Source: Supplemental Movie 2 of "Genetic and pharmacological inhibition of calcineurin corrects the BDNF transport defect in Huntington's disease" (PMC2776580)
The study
The authors test whether inhibiting the phosphatase calcineurin, which dephosphorylates huntingtin at serine 421, affects the transport of vesicles containing BDNF (brain-derived neurotrophic factor) in neurons carrying mutant huntingtin. FK506 is a drug that blocks calcineurin; DMSO is the vehicle control.

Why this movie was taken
It gives example recordings of live neurites from primary cortical neurons of HdhQ111/Q111 knock-in mouse embryos, electroporated with BDNF-mCherry, which marks BDNF vesicles (dark spots on a light background here). There are four stacked strips: DMSO fluorescence, then its tracked vesicles as white dots on black; below, FK506 (1 µM, 30 min) fluorescence, then its tracked vesicles. According to the caption, six randomly chosen vesicles were tracked per recording. Images are 1 per second for 2 min (300 ms acquisition); the printed clock runs from 0 to 120 s. Scale bar 5 µm. Which end of each neurite faces the cell body is not stated.

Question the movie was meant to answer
How do BDNF vesicles move along neurites of HdhQ111/Q111 neurons with vehicle and with FK506, and do the two differ?

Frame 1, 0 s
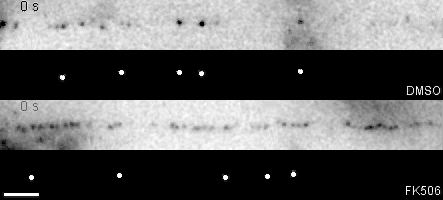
Each strip follows one neurite of a cortical neuron whose own huntingtin carries the expanded polyglutamine tract, with BDNF-mCherry marking the vesicles that carry this growth factor. Cortical neurons normally ship BDNF along their axons to striatal neurons, which depend on it. Kinesin and dynein pull the vesicles in opposite directions along microtubules, and huntingtin, working with HAP1 and dynactin, helps couple these motors to the cargo. From other work, the polyglutamine expansion weakens this transport, while phosphorylation at serine 421 favours kinesin recruitment and outward movement. Calcineurin removes that phosphate, so FK506 should preserve it; the movie tests whether vesicles then travel better.

At 0 s, both neurites hold discrete BDNF vesicles strung in single file, as expected for cargo confined to a thin process. The DMSO neurite has a few strong puncta separated by long, nearly empty stretches, whereas the FK506 neurite is more densely filled, with runs of closely spaced vesicles that partly merge. This neurite has already had 30 min of drug, but the difference could equally reflect expression level or the neurite chosen. Five vesicles are marked in each, so a sixth may enter later. A single frame cannot separate moving vesicles from parked ones, and without known polarity, direction cannot yet be called anterograde or retrograde.

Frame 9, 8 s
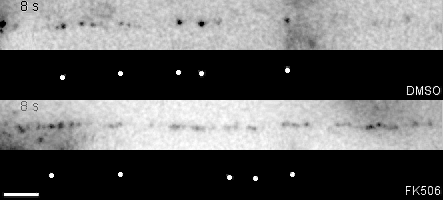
Motors are hauling a minority of BDNF vesicles in both neurites, while most stay parked. In the DMSO neurite, one of the five tracked vesicles makes a brief run of about 2 µm between 2 and 6 s, near 0.5 µm/s, then stops; the other four hold position. An untracked vesicle also shifts about 1 µm the same way late in the interval, so transport in this mutant neurite is sparse rather than absent.

In the FK506 neurite, two of five tracked vesicles run in opposite directions. One covers nearly 3 µm, fast at first (about 0.5 µm/s), then hesitating before moving again; the other goes about 1.7 µm and then stalls. The fastest vesicle is untracked and faint: it covers about 3 µm between 5 and 8 s, near 1 µm/s. Opposed runs in one neurite suggest that both kinesin and dynein are working here, probably with pauses when motors detach or counteract each other. The remaining tracked vesicles only jitter, perhaps tethered or held between opposing motors. The tracked runners move at similar speed in both neurites, so the first 8 s show no clear effect of FK506 beyond somewhat more moving cargo.

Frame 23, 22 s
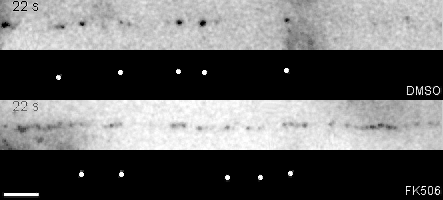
Motors carry one tracked vesicle in the FK506 neurite about 4 µm between 8 and 15 s, roughly 0.6 µm/s, past parked cargo. This run is too directed for diffusion, and a stationary neighbour does not block the track; probably several microtubules lie side by side, or the motors step around. Its track then holds still to 22 s, but the punctum there fades after 15 s as a fainter one appears ahead, pauses from about 17 to 21 s and reaches the next parked pair by 22 s. The cargo has probably moved on in short bursts, leaving the track on another vesicle, although a second vesicle could have left instead. The other tracked vesicles mostly fluctuate. One track shifts about 1 µm in the last 2 s, but the stronger vesicle it had followed stays in place, so it has probably passed to a faint neighbour.

In the DMSO neurite, no tracked vesicle makes a comparable run: the largest displacement is a slip of about 0.5 µm after 17 s. Transport is not absent, though, since an untracked vesicle reaches its neighbour by 10 s and parks there, and the bright cluster at one end shifts inward around 17 s.

The longest tracked run is again under FK506, but it comes from a single vesicle, and without polarity it cannot be credited to kinesin.

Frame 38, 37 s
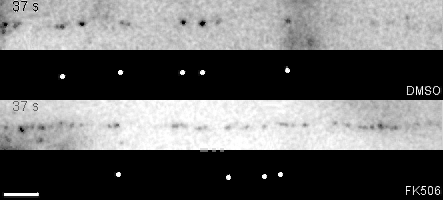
Motors in the FK506 neurite now reverse cargo rather than carry it far. One tracked vesicle drifts about 0.7 µm one way until 27 s, then turns and covers about 2 µm back, most quickly between 30 and 32 s. It merges with a parked neighbour and appears to emerge past it by 37 s. Such switching suggests that a vesicle can carry both kinesin and dynein, with control alternating between them, though crowding leaves its identity uncertain. A second track backs up about 1.2 µm and regains that ground by 30 s, but it lies on a faint vesicle close to a stronger one that hardly moves, so its reversal is less secure. Two others only fluctuate. The remaining track ends after 29 s, but a faint punctum persists there, so this is not evidence of fusion or release.

The tracked DMSO vesicles stay nearly parked, two making shifts of about 0.6 µm, while an untracked vesicle separates from the bright end cluster. A much fainter untracked vesicle appears to run about 8 µm toward that end by 34 s, near 0.7 µm/s, so the motors of this mutant neurite can haul dim cargo while bright cargo stays put. Tracked FK506 cargo is again more mobile, but back-and-forth motion delivers little BDNF, so mobility and net transport must be judged separately.

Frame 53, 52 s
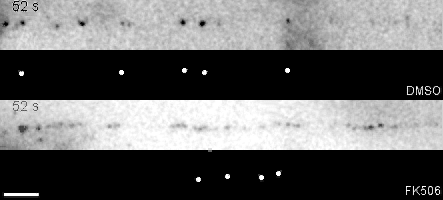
Motors now sustain long hauls in both neurites. In the DMSO neurite, one vesicle of an adjacent pair barely moves until 43 s, then travels about 5 µm by 50 s, pausing around 44 to 46 s and then reaching about 1.2 µm/s until 49 s. It slows close to the bright end cluster, leaving a fainter vesicle behind. Engaged motors in this mutant neurite can therefore carry BDNF at ordinary motor speed. Its sparse transport may reflect how rarely motors engage or stay engaged, rather than slow stepping. The other four tracked vesicles stay nearly parked.

In the FK506 neurite, a vesicle leaves a parked pair and covers about 11 µm by 52 s without reversing, the longest run so far. It starts near 0.5 µm/s, peaks around 1.2 µm/s between 44 and 47 s, and passes stationary cargo on the way. Another track seems to go about 1.6 µm and return, but a neighbouring vesicle moves in to the same place meanwhile, so the track may simply have swapped between the two. The remaining two fluctuate.

The two runners reach about the same peak speed; the FK506 vesicle keeps going for longer. That points to longer motor engagement rather than faster stepping, but each condition contributes only one tracked runner and polarity remains unknown.

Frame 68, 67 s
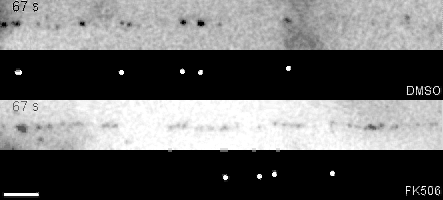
Motors keep one BDNF vesicle in the FK506 neurite moving without a visible reversal. Apparently the same runner as before, it covers a further 19 µm or so, bringing its haul to roughly 30 µm at about 1.3 µm/s over this interval. Single kinesins typically detach after about a micrometre in vitro, so several motors probably share this cargo, with opposing ones held inactive. The runner passes parked vesicles, coinciding with one around 60 to 62 s, and is well beyond it by 64 s. A faint untracked vesicle runs the opposite way from about 54 to 65 s, nearly 13 µm at just over 1 µm/s, so both directions of transport are working. The other three tracked vesicles only jitter within about a micrometre, so the drug has not mobilised all cargo.

The DMSO runner has lost its sustained motion near the end cluster: it slips back about 1 µm, then creeps closer by 67 s. Its track jumps about 2 µm away at 57 s because a fainter vesicle arrives, travelling toward the cluster, and parks beside it; this is not a reversal. Another faint vesicle moves the other way, about 7 µm with a pause near 60 s, until it reaches a parked pair. DMSO cargo is therefore moving too, mostly as dim vesicles that were not tracked; the long FK506 haul remains the contrast.

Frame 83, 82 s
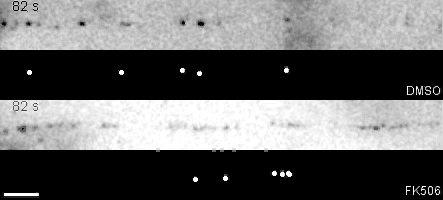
Motors in the FK506 neurite now move several BDNF vesicles at once, so the contrast no longer rests on one runner. That runner continues about 9 µm in the same direction, slowing to roughly 0.4 µm/s until 72 s, then recovering to about 0.8 µm/s. Its track is interrupted after 81 s among crowded vesicles, where it may simply be unresolvable rather than released.

A newly tracked vesicle leaves a parked one around 74 s and travels over 3 µm the opposite way by 80 s, then slows. Two others drift about 2 µm in the runner's direction, mostly after 74 s, although crowding makes their identities uncertain. Traffic both ways argues against FK506 simply biasing one motor; more frequent motor engagement is a possible explanation.

In the DMSO neurite, the earlier runner reverses: the strong vesicle beside the end cluster moves about 1.5 µm away after 77 s, and the faint punctum left there is a neighbour that was parked before it arrived. The other tracked vesicles stay nearly parked. A faint untracked vesicle, however, leaves a parked pair around 71 s and travels about 8 µm by 82 s, near 0.7 µm/s, along or just beside this neurite. Motors can thus make a long run here without FK506.

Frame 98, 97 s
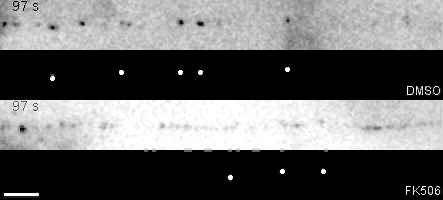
Motors in the DMSO neurite now carry one BDNF vesicle steadily away from the end cluster: about 3.3 µm, near 0.4 µm/s until 90 s, then slowing to a stop by 94 s close to a fainter vesicle. This strong vesicle is the earlier runner, which has now undone most of its 5 µm haul. The other tracked DMSO vesicles stay parked. The faint untracked vesicle goes on in its own direction, passing two strong parked vesicles and covering about 5 µm at roughly 1 µm/s before it is lost around 87 s. Since leaving the parked pair it has travelled about 13 µm, so long runs are not confined to the FK506 neurite.

In the FK506 neurite, a vesicle runs about 4 µm between 84 and 87 s (near 1.3 µm/s) and is no longer tracked afterwards, probably having left the field. Its direction and speed suggest that it is the long runner emerging from the crowd. Another vesicle waits among neighbours until 92 s, then covers nearly 5 µm in the same direction by 97 s, near 1 µm/s. The opposite-moving vesicle advances 1.4 µm before its track ends among crowded cargo. This sudden departure suggests that some parked cargo keeps motors ready to engage. Tracked FK506 cargo moves faster than tracked DMSO cargo here, but from only one neurite per condition.

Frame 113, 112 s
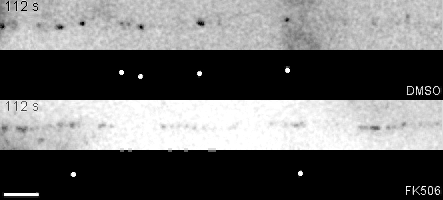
Motors in the FK506 neurite now give a BDNF vesicle its most sustained fast haul yet: about 22 µm in 15 s without visible reversal. It leaves the site where it was parked just after 98 s, then holds roughly 1.3 to 2 µm/s, passing many parked vesicles. The vesicle that left its neighbours at 92 s pauses until 100 s, then resumes in its original direction, opposite to the fast runner, and covers over 4 µm by 105 s before its track ends near crowded cargo. Fast, persistent runs both ways weaken any idea that the drug helps only kinesin; in other cortical neurons, FK506 raised both anterograde and retrograde BDNF velocity (PMC7005633). Perhaps phosphorylated huntingtin keeps motors of either kind engaged. A third creeps about 2.6 µm, mostly after 104 s.

In the DMSO neurite, one strong vesicle stays parked until 105 s, then abruptly travels nearly 6 µm by 111 s, averaging 0.9 µm/s, and leaves its former place empty. Another shifts about 1 µm and stops; the other three stay parked. Parked cargo in this mutant neurite can thus still recruit or reactivate motors. Its speed once moving approaches that of FK506 cargo; what differs is that tracked DMSO vesicles start less often and stop sooner.

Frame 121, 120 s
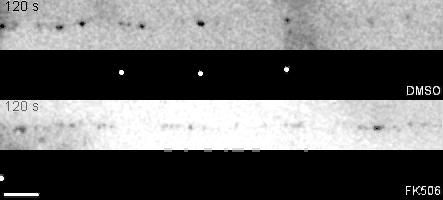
Motors in the FK506 neurite keep hauling one BDNF vesicle toward the edge of the field. Apparently the fast runner from before, it covers nearly 6 µm more in the same direction by 118 s, for a total near 28 µm. It slows from about 1.6 to 0.4 µm/s by 116 s among parked vesicles, is untracked at 117 s, and is marked again about 1.7 µm farther on at 118 s, so some motors probably stayed attached through the slowdown or re-engaged quickly. The track then leaps about 4 µm in one second to the field edge, about twice the speed of any clear run here, and onto a place where a vesicle was already parked. The runner may therefore have been lost in the crowd rather than have left. The other tracked vesicle only jitters until its track ends after 116 s.

In the DMSO neurite, all strong puncta hold position, so the abrupt run before 112 s has ended. One track stops after 118 s although its vesicle remains visible. A faint untracked vesicle seems to creep about 4 µm far from the end cluster.

Over the two minutes, tracked FK506 cargo moved more often and ran longer, consistent with better motor engagement when calcineurin is blocked, while faint DMSO cargo also made long runs. One neurite per condition, with no phosphorylation readout, cannot prove that serine 421 is responsible.

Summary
Cortical neurons move BDNF vesicles along microtubules with opposing motors, kinesin and dynein, which huntingtin helps attach to the cargo. In both HdhQ111/Q111 neurites, most vesicles stayed parked and a few made abrupt, directed runs. In the DMSO neurite, one tracked vesicle travelled about 2 µm by 6 s and another about 5 µm between 43 and 50 s. The latter moved most of the way back by 94 s. A third left a long-held position after 105 s and covered nearly 6 µm by 111 s. These runs went at about 0.4 to 1.2 µm/s. Fainter, untracked DMSO vesicles also moved: one covered about 13 µm between 71 and 87 s, near 0.8 µm/s, along or just beside the neurite.

In the FK506 neurite, early vesicles ran a few micrometres and some seemed to reverse. From about 39 to 87 s, one probably covered some 45 µm, at up to about 1.3 µm/s, passing through a crowd on its way out of the field. After 98 s, a vesicle parked until then ran about 28 µm the opposite way by 118 s, reaching nearly 2 µm/s. Its final marked jump to the field edge is doubtful.

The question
The movie answers this partly. Vesicles in both neurites alternate long pauses with runs in either direction. The tracked FK506 vesicles moved more often, exceeding 0.3 µm/s in about a quarter of their three-second intervals against about one in twenty for DMSO, and ran farther: compare 22 and 67 s, and 97 and 112 s. Peak speeds overlapped until the last fast FK506 run. This fits improved transport with calcineurin blocked. However, there is one neurite per condition, two runs dominate the contrast, six chosen vesicles miss much of the faint moving cargo, several tracks swap vesicles, and the FK506 neurite held more vesicles from the start. With unknown polarity, anterograde and retrograde effects cannot be separated, and nothing here reports serine 421 phosphorylation.

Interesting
1. The two longest FK506 hauls went in opposite directions. Blocking calcineurin may help whichever motor is engaged rather than favour kinesin. In Mecp2-silenced cortical neurons, FK506 likewise raised BDNF velocity both ways (PMC7005633). Confidence here is low to moderate, because tracks crossed crowded cargo. Neurites of known polarity, for example in microfluidic chambers, with phospho-dead and phospho-mimetic S421 in mutant huntingtin would test this.

2. Vesicles parked for about 100 s started abruptly in both conditions (DMSO after 105 s, FK506 after 98 s). Parked cargo may keep inactive motors or be released from a tether. The switch is fairly clear in DMSO, but the mechanism is a guess. Imaging motors or huntingtin together with BDNF would show whether they arrive just before departure.

3. In the DMSO neurite, the longest run (71 to 87 s) was made by a faint vesicle, while most bright ones stayed parked. Dim vesicles may be single, newly made carriers and bright puncta clusters held at docking sites. The run is fairly secure; the link with brightness rests on few vesicles, and the cause is a guess. Tracking all vesicles by brightness in many neurites, with a synaptic marker, would test this and show whether FK506 frees docked cargo or only speeds what already moves.

